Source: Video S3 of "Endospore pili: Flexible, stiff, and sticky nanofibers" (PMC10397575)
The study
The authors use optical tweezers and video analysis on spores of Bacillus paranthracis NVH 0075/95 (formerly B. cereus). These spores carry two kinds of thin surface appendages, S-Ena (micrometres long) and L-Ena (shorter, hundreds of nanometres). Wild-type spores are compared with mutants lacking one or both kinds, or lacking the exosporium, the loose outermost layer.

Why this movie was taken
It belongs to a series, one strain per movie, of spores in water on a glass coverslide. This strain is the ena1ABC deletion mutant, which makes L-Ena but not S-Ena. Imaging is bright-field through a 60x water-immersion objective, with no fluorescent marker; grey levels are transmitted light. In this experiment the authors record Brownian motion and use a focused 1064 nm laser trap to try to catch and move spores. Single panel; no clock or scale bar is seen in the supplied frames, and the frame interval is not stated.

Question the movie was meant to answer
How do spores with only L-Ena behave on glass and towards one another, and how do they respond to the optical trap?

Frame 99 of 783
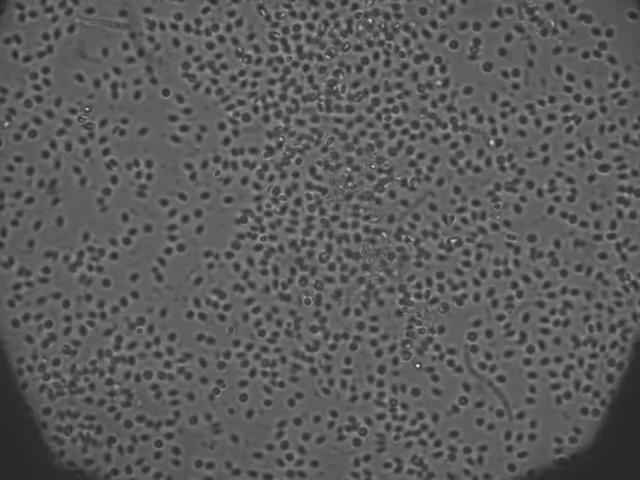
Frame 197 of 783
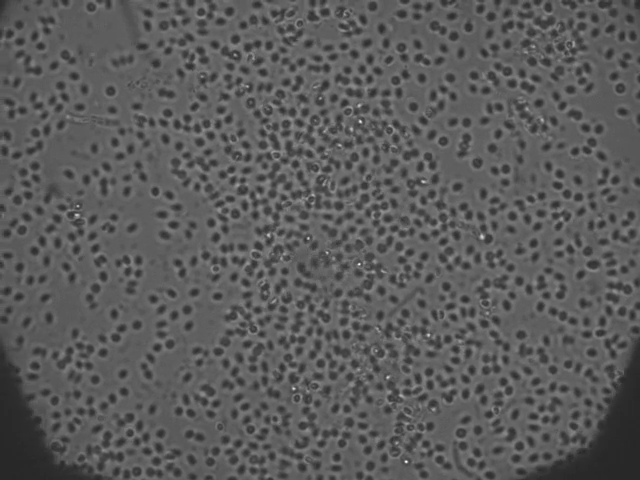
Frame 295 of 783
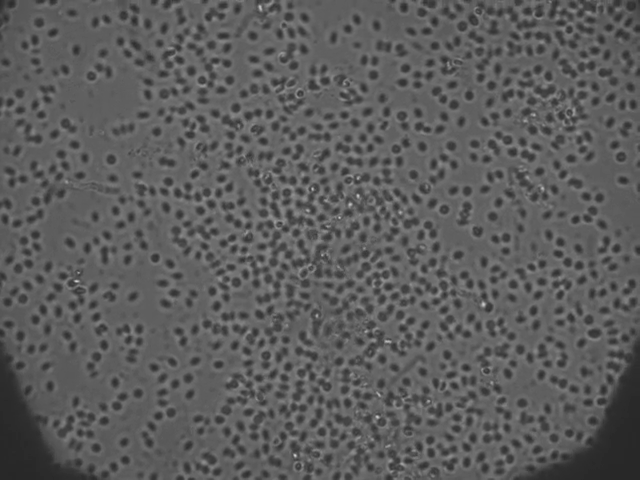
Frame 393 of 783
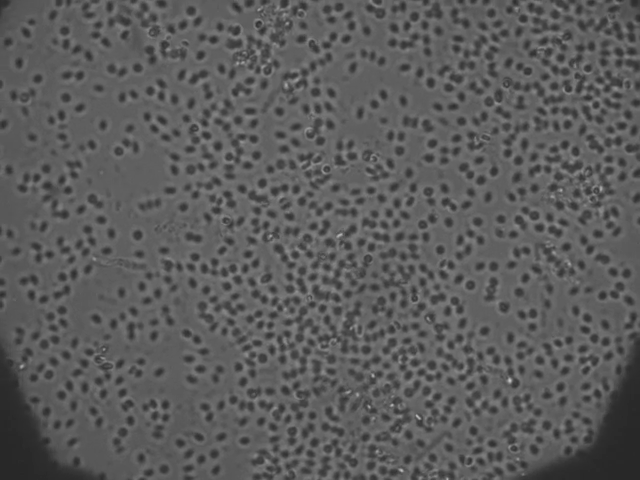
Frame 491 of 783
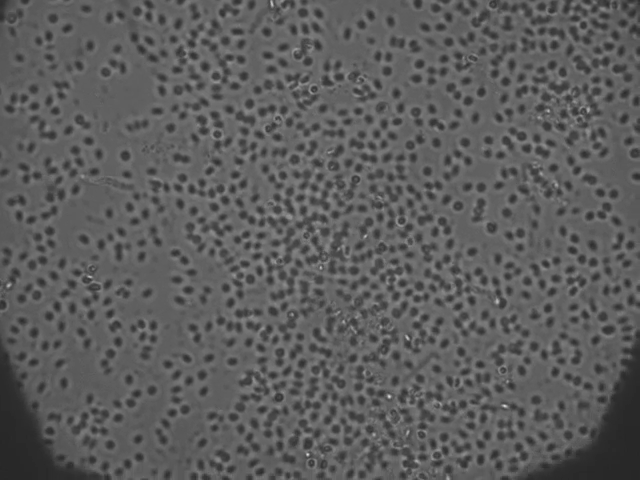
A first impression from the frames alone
A trapped spore outlasts a fast sweep, yet others are lost after about one spore length of slow transport. Seen: in frames 45-69 a ringed spore keeps its optical position while the layer smears by several spore lengths per exposure. In frames 597-631 two spores at the same position are lost after about one spore length of slow glide. If drag set the limit, fast motion should be the harder test, so drag alone is a poor explanation. Inference: slow holds may end when the next surface spore collides with the held one, or when a short retained contact (L-Ena or loose exosporium) pulls tight. The spore in the fast sweep may have been lifted clear of the layer. A release distance set by neighbour spacing would point to collision; one that ignores spacing would point to a tether.

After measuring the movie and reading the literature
Trapped spores are lost in crowds, not flow
One laser-held spore kept its place while the glass raced past for about a hundred spore widths, whereas spores held in the slow-moving crowd were let go after about one to five spore widths, which speaks against water drag and for some contact with the crowd or glass, and short holds also occur in spores with no appendages.

What is missing comes first. Laser power, trap height and frame interval are not recorded, there is no sparse field, and only one spore is seen in the fast sweep. The cause of loss is therefore inferred. The test that would point to collision, more spores in the path at the end of a hold, is not significant in this movie (5 of 11 ends, 3 of 11 midpoints, p=0.32).

The spores form a carpet on glass that slides past a fixed laser focus. In frames 45-69 the carpet moves about 35 px per frame, down and then up, for about 100 spore widths. A ringed spore stays within about 1 px of the same point in the clear frames. It is hidden in a few frames, so an unbroken hold is inferred. The spot is empty at 613-615, so this is no camera mark.

The slow losses are less tidy than first read. One of the two named losses is clear (597-609). The other is uncertain, since compression is poor and the trap is filled again by 633. Of 39 slow holds the median is 7 px, near the detection floor, but three last 24-41 px, up to about five spore widths. 'About one spore length' is not a rule.

Drag is a poor explanation. The faster flow gives no visible lag, while in slow glides 6 of 11 longer holds creep at least 2 px downstream and none upstream. The other five creep less, and five of the eleven do not reach carpet speed afterwards, so some may not be real losses.

A tether is also a poor explanation for these longer holds. All 11 spores slid more than 8 px past the carpet, though the set was selected for lasting. None of 77 holds in three movies ended with the fast return that a stretched tether would give. Spores with neither appendage show the same 7 px median at the same stage speed, so L-Ena is not required.

Contact with the crowd or glass is what remains. Support for a neighbour in the path is mixed: positive in the S-L- movie (24 of 34 ends, 12 of 34 midpoints, p=0.02), absent in wild type (p=0.42), and not significant here. The clear loss at 597-609 has its next oncoming spore still about 16 px away.

The source paper, the nearest work I opened, already says most L-Ena-only spores are immobilised, few float, and the trap could not remove bound ones; it traps free ones to measure drag. What is left is a small qualification: some spores here can be shifted, but whether they were ever glued down is unknown.

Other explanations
L-Ena tether pulled tight (8%). Against: 0 of 11 spores overshoot layer speed after release, as a snap-back would (0 of 34 in S-L-, 0 of 32 in WT); all 11 slid more than 8 px (about 1 um at an assumed 0.12 um per px), far beyond the 200 nm the paper gives for L-Ena; S-L- spores show the same 7 px median run. Limit: a slow recoil would be missed.
Spores rigidly glued to glass at their original site (10% for the spores in these longer runs). Against: 11 of 11 slid. It may still explain the rest of the time, when nothing stays in the trap; that was not tested.
Drag (under 5%). Against: no lag in the 1 fast event. Force could not be measured.
Laser lowered or shuttered (10%). For: loss at 627 is abrupt. Against: something is back in the trap by 633. No power log.
Focus or trap height change (15%). For: fine contrast of the layer falls from about 126 at frame 41 to about 60 at frame 600. Smear contrast cannot settle height because exposure is unknown.
Another spore competing for the trap (20%, overlaps with contact). For: pile-ups at 701-737.
One spore in the fast sweep being several in turn (5%). The ring vanishes in some frames, but returns at the same pixel.

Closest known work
PMC10397575 (source, opened): nearest. Same strain and movie; free spores trapped for drag, bound ones not removed. Left over: hold lengths and the lag comparison, which are descriptive.
PMC12628813 (opened, passages): same strains; adhesion to glass similar for WT and bald spores, in line with short holds in S-L- too; bulk assay without a trap.
PMC5491521 (opened, passages): bacteria held to glass by several reversible tethers, with confined motion; different cells and no stage glide.
PMC7582954 (abstract only): 1064 nm trap detaches algae from glass through their light response.
PMC5698761 (abstract only): B. cereus spores resist high shear on steel; no trap.

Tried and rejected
Camera mark at the trap: rejected, site empty at 613-615. Ring template: failed, then rarely beat random sites, so replaced by a still-versus-layer correlation. Smear contrast as a focus gauge: not decisive. My earlier statement that most slow-held spores are glass-bound: dropped, since 11 of 11 slid past the layer. Collision test: no difference in the main movie (p=0.54; p=0.32) or WT (p=0.42), positive in S-L- (p=0.02), one of three movies and not corrected for three tests. Snap-back: 0 of 77 runs in three movies. Ranking strains by hold fraction (S-L- 0.60, WT 0.45, S-L+ 0.31) not pressed: one movie per strain, with different crowding. First cross-movie run returned nothing.

